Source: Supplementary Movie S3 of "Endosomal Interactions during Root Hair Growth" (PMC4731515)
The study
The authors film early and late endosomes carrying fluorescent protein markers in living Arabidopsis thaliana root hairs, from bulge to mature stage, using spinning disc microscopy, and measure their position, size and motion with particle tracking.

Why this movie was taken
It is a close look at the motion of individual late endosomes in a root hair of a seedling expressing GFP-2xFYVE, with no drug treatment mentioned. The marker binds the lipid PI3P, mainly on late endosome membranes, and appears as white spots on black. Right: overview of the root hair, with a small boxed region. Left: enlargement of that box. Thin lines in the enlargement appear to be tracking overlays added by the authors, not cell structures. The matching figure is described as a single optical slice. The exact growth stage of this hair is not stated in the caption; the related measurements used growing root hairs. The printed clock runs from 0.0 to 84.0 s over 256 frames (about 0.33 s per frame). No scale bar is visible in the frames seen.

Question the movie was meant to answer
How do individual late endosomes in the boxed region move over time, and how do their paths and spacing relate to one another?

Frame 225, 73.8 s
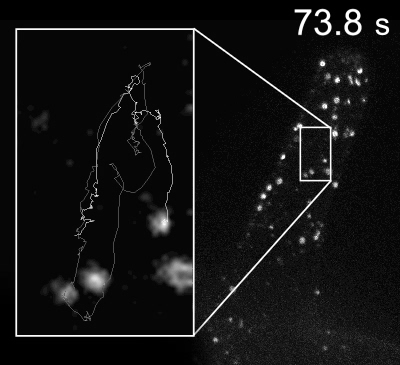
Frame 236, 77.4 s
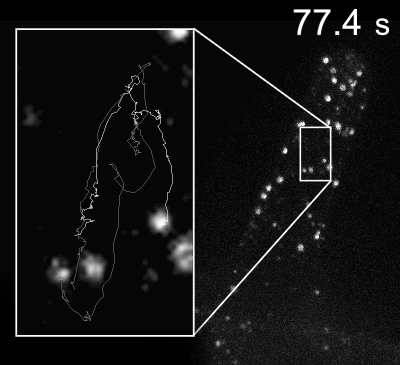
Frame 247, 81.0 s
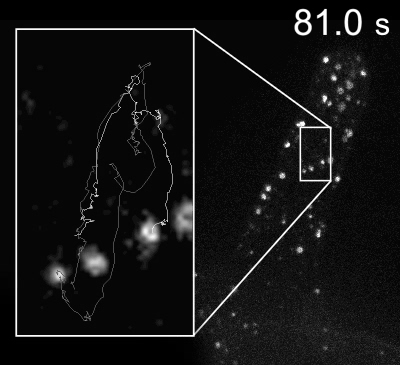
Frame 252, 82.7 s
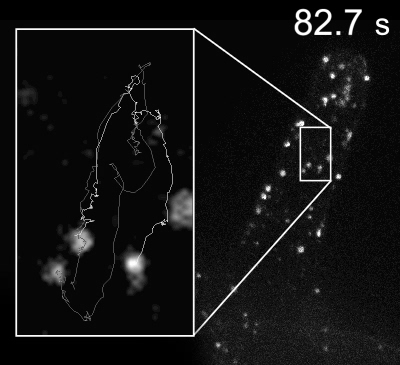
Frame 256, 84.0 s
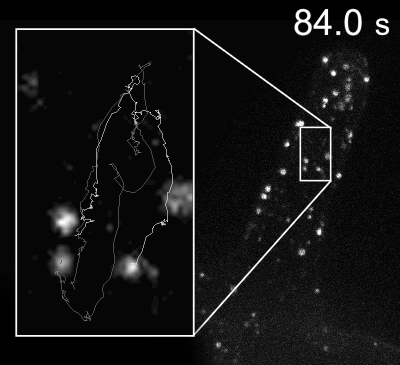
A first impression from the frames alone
A dim body approaches a stalled late endosome, and the two then move off baseward together. Seen: the dim 'tail' noted late on the former partner can be traced back. A faint spot lies well baseward of the stalled former partner at 76.8-77.4 s, edges tipward by 79.1 s and sits against it at 81.0 s. At 81.4-82.7 s the former partner leaves its stall and moves baseward with the dim signal beside or just ahead of it, and by 84.0 s the dim signal has swung to one side as a partly separate spot. So the companion apparently approached from the direction in which the pair then travelled, and reversed on contact. Inference: the companion could have brought engaged motors or an actin link to a stalled endosome, or both could have been caught by one new local stream. The later appearance of a separate spot argues against a tubule pulled from the endosome, but the signal is faint and its identity between sampled frames is uncertain.

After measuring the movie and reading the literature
Faint spot meets stalled endosome before it leaves
In one root hair, one faint endosome-marker spot was seen to come up to one nearly motionless endosome, which then moved off with faint signal at its side; but that endosome had already shifted before they met, and whether the meeting set it moving is untested.

First, what could not be settled. The claim that contact releases the endosome needs many stall exits with faint neighbours detected, and a perturbation of actin or myosin. The first was tried and is too insensitive: it detects bright arrivals but mostly misses faint ones, and it does not register this very event. The second cannot be run on these movies. Cause is therefore untested, and all that follows rests on one event in one root hair.

What is seen. The dim companion is real: in the unclipped overview it stands 6-14 standard deviations above other dark places in the box, and that place was empty earlier. It can be followed through frames 227-247. Its history goes back further than the first reader saw: at 72.5-74.1 s it is a lobe on the flank of the large late arrival, then stands free. Whether it is a small late endosome or a larger one out of focus cannot be told from one slice. The gap to the stalled endosome shrinks from about 3.2 to 1.3 um. Afterwards a faint signal well above the usual halo sits baseward of the endosome, turns smoothly to its side, and is partly separate at the end. The two are unresolved for frames 248-249, so sameness is a likely inference.

The order is mixed. The endosome first shifts at 78.7 s with the companion 2.4 um away, and pauses again. It creeps from 80.7 s, as contact is reached, and makes one fast step of 0.93 um at 81.4-81.7 s. Contact precedes the fast step but not the first departure. No dropped frame or stage shift explains that step.

What counted against my readings. I first took the event for a shared local flow, because another endosome started an opposite run in the same frames. Coincident nearby exits are no commoner than chance, 2 against 3.0 expected. The companion also did not share its neighbours' early drift. Against pure coincidence, S3 has slightly more new neighbours before exits than control (3 of 48 against 1.5%, p 0.04; 2 of 49, p 0.10), none of them this event. S2 shows no excess: 11 of 144 against 6.9%.

The nearest paper is the source itself, which reports approach and joint travel of late endosomes but plots the bright pair only to about 60 s. What is left as new is one faint companion near one stall exit. Chance encounter remains the default; a trigger is neither shown nor excluded.

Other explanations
1. Contact-triggered exit (D brings motors or an actin link). For: order of contact and fast step, joint baseward signal, D ahead of A at 250-252. Against: first shift before contact; no enrichment in S2, a test weak for faint bodies. About 18%.
2. A moves into D and carries or pushes it. For: A's centre at 249 (141,252) is nearly where D was at 247 (145,255). Against: D itself closed about two thirds of the gap between 239 and 246. About 14%.
3. A shared local stream catches both. For: both go baseward. Against: drift and coincident-exit tests above give no support. About 6%.
4. Two different faint objects, the second from 249-250. For: unresolved at 248-249, and another faint patch near (155,315) at 250-256 (z 2.5). Against: that patch stays separate to 256; tail direction turns smoothly. About 5%.
5. Tubule from A: against, D was separate from A for about 20 frames. About 1%.
6. Noise or display artefact: excluded for 227-246. About 1%.

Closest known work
Nearest, opened: PMC4731515, the source paper. Same: late endosomes approach, stay close, move together (dancing-endosomes). Left as new: one faint companion reaching a stalled endosome around the time it leaves; 1 event.
PMC13680970 (opened, passages): direct, hitchhiking and hydrodynamic models of plant organelle movement tested with motor boosters and anchors in tobacco leaf; population level, no contact-timed exits.
PMC3953408 (opened, passages): mitochondria reversing in Arabidopsis root hair subapex (19 turned on loops, 11 reversed on cables, 12 without visible bundle in 16 s); reversals are common, but partners were not reported in the passages read.
PMC4591342 and PMC9882315: abstracts only, streaming and hitchhiking.

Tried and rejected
Dim-blob linking without an intensity cut caught the drawn track lines. Unconstrained dim centroid was pulled by bright halos, replaced in a check. First calibration gave nan, redone. Shared-flow reading from my first draft rejected by the coincident-exit test and by D's own drift. Stall-exit test: by injection, 14, 22 and 47 of 163 exits flagged at amplitude 15, 25, 40 (uninjected 13; 45 of 61 eligible at 40), and it missed this very event, so its null says nothing firm about faint companions. Not run: the test in S5 and S6; S1 not opened.

